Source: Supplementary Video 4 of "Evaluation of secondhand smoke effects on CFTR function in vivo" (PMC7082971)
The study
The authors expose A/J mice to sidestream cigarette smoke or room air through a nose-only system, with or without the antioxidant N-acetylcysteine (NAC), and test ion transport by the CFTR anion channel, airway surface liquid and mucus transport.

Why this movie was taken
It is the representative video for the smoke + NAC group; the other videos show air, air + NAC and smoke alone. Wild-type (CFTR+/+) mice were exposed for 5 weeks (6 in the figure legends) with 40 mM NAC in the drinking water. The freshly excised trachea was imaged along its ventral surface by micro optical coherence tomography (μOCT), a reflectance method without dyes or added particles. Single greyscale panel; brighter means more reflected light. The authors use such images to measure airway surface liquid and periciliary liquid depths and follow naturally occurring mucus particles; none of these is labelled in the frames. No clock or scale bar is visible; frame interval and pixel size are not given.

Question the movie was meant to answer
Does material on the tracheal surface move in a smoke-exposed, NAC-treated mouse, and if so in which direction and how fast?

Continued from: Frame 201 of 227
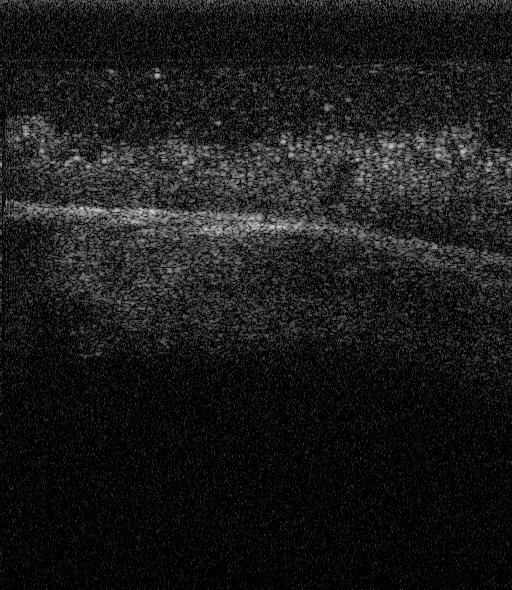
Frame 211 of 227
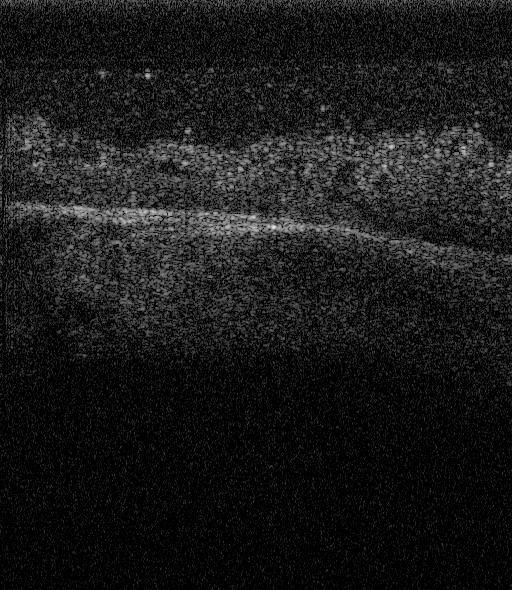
The fluid next to the granular band is practically at rest on the mound side while the layer above keeps flowing. A scatterer just above the band persists without measurable travel, and one slightly higher shifts very little before fading. Meanwhile the brightest upper fleck and the one ahead of it advance toward the mound by similar distances, and the lasting scatterer above the low-scattering cleft covers a little under half as much. At the end away from the mound, flecks just above the band still creep toward it.

This supports shear from above, with little fluid movement at the band. The stationary scatterers could also be debris caught on mucus, and their persistence makes rapid cross-plane transport there unlikely.

The cleft keeps its place and has become fainter, as if weakly filling or leaving the plane. Fast rhythmic flicker continues at spots along the band's lower edge near the mound. Cilia probably beat beneath mucus that is not being cleared along this section, and NAC's contribution remains unshown.

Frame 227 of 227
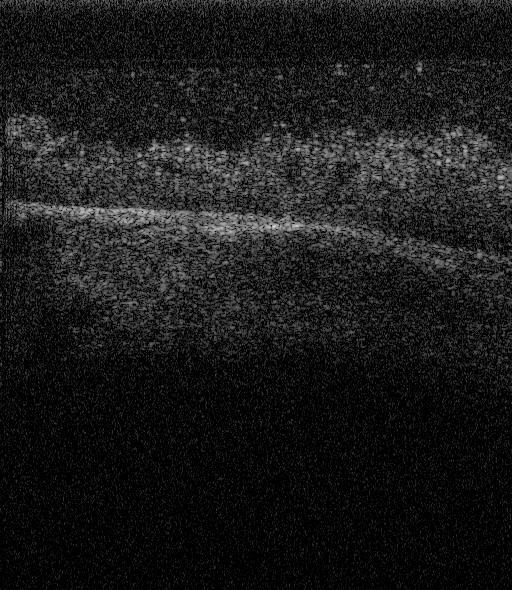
The fluid is still driven from its upper boundary when the recording ends. The leading upper fleck keeps its small, even steps toward the mound. Two new flecks emerge late, far behind it and slightly higher, and move the same way, somewhat faster. Speed therefore keeps rising up to the boundary and falls as the fluid nears the mound, so the upper layer is not strictly one rigid film, as I had sometimes described it.

Nearer the wall, the scatterer just above the granular band becomes indistinct without clear advance. The sheet has not moved. The band has not been carried as a whole, but over the recording it has deformed slowly: its upper fringe has crept toward the mound at less than a tenth of the upper fluid's pace, while its deeper part at the far end has crept the opposite way. That marks it as a soft mass, probably mucus, rather than epithelium.

Along its lower edge near the mound, spots still flicker in rhythm. Surface fluid moves in this smoke + NAC trachea, then, and cilia probably beat, but the thick mucus between them is hardly transported. Laryngeal direction, absolute speed and NAC protection cannot be determined here.

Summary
In a working airway, cilia beat in a hydrated periciliary layer and carry mucus toward the larynx, with CFTR supporting that hydration. In this smoke + NAC trachea, a thick granular band, probably mucus, rests on an epithelium that lies on a strongly scattering sheet. Along the band's lower edge, narrow low-scattering slits, probably periciliary liquid, persist throughout. Several small spots there flicker rhythmically. The strongest repeats about every three frames and recurs through most of the recording (frames 13–227, weaker at 25–34), so cilia are probably beating under the band.

Above the band, suspended flecks travelled steadily over a fixed wall throughout (frames 1–227). Upper flecks moved toward the raised mound in small, even steps, often keeping their spacing (34–55, 118–142). Speed fell almost in proportion to depth, to about half at middle depth and less than a tenth at the band's surface. It was lower beside the mound at the same depth (178–189). The band itself deformed by only a few per cent of the section's width. Its upper fringe crept toward the mound, and its deeper part at the far end crept away. This shear probably reflects a current driven near the air-liquid interface and held back by the mucus.

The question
The movie answers this partly. Material above the tracheal surface does move: flecks travel toward the mound while the tissue stays put, clearest in frames 34–55, 118–142 and 201–211. The fluid near the boundary moves steadily, whereas the thick mucus next to the epithelium hardly moves, although cilia probably beat beneath it. Absolute speed cannot be given without frame interval and pixel size. If usual μOCT settings applied (a 0.5 mm section at 32–40 frames per second, PMC3553101), the upper flecks would move at roughly 40–50 µm/s, the band's fringe at about 3 µm/s, and the strongest tuft would beat near 12–14 Hz, unless sampling disguises a faster beat. For comparison, excised mouse trachea elsewhere showed 9 Hz and particle speeds near 39 µm/s before stimulation (PMC2654158). The larynx cannot be located without orientation. One movie cannot show smoke damage or NAC protection. In the study's single air-control video, the fluid is clear down to a flickering epithelial surface and particles beside it do travel. Its smoke video shows granular masses above the wall that resemble this band.

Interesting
Flow speed rises steadily from the band up to the boundary and does not level off there (1–227). Drag applied at the surface, by evaporation, surface tension or a film pulled from elsewhere along the trachea, would do this. I am confident of the gradient, less so of its cause. Imaging in a humidified chamber, before and after stopping the cilia, would test it.

The rhythmic spots lie beneath the band, yet the band barely moves. Cilia could be uncoupled from thick or tethered mucus, as in mucus stasis. I am fairly confident of the rhythm and its place, moderately confident that it is ciliary, and less sure of the band's composition, which might include shed cells. High-speed imaging of the same site, mucin staining and a mucus-cleaving agent would help.

At the end away from the mound, the band's top and its deeper part creep in opposite directions. This could be slow rolling, perhaps with cilia pushing its base one way and the current its top the other; that is a guess. Volumetric μOCT would show whether the mass turns. It would also show whether the persistent low-scattering cleft, which stays in place but grows fainter late (201–227), is a fold, a fluid-filled crevice or a gland opening.

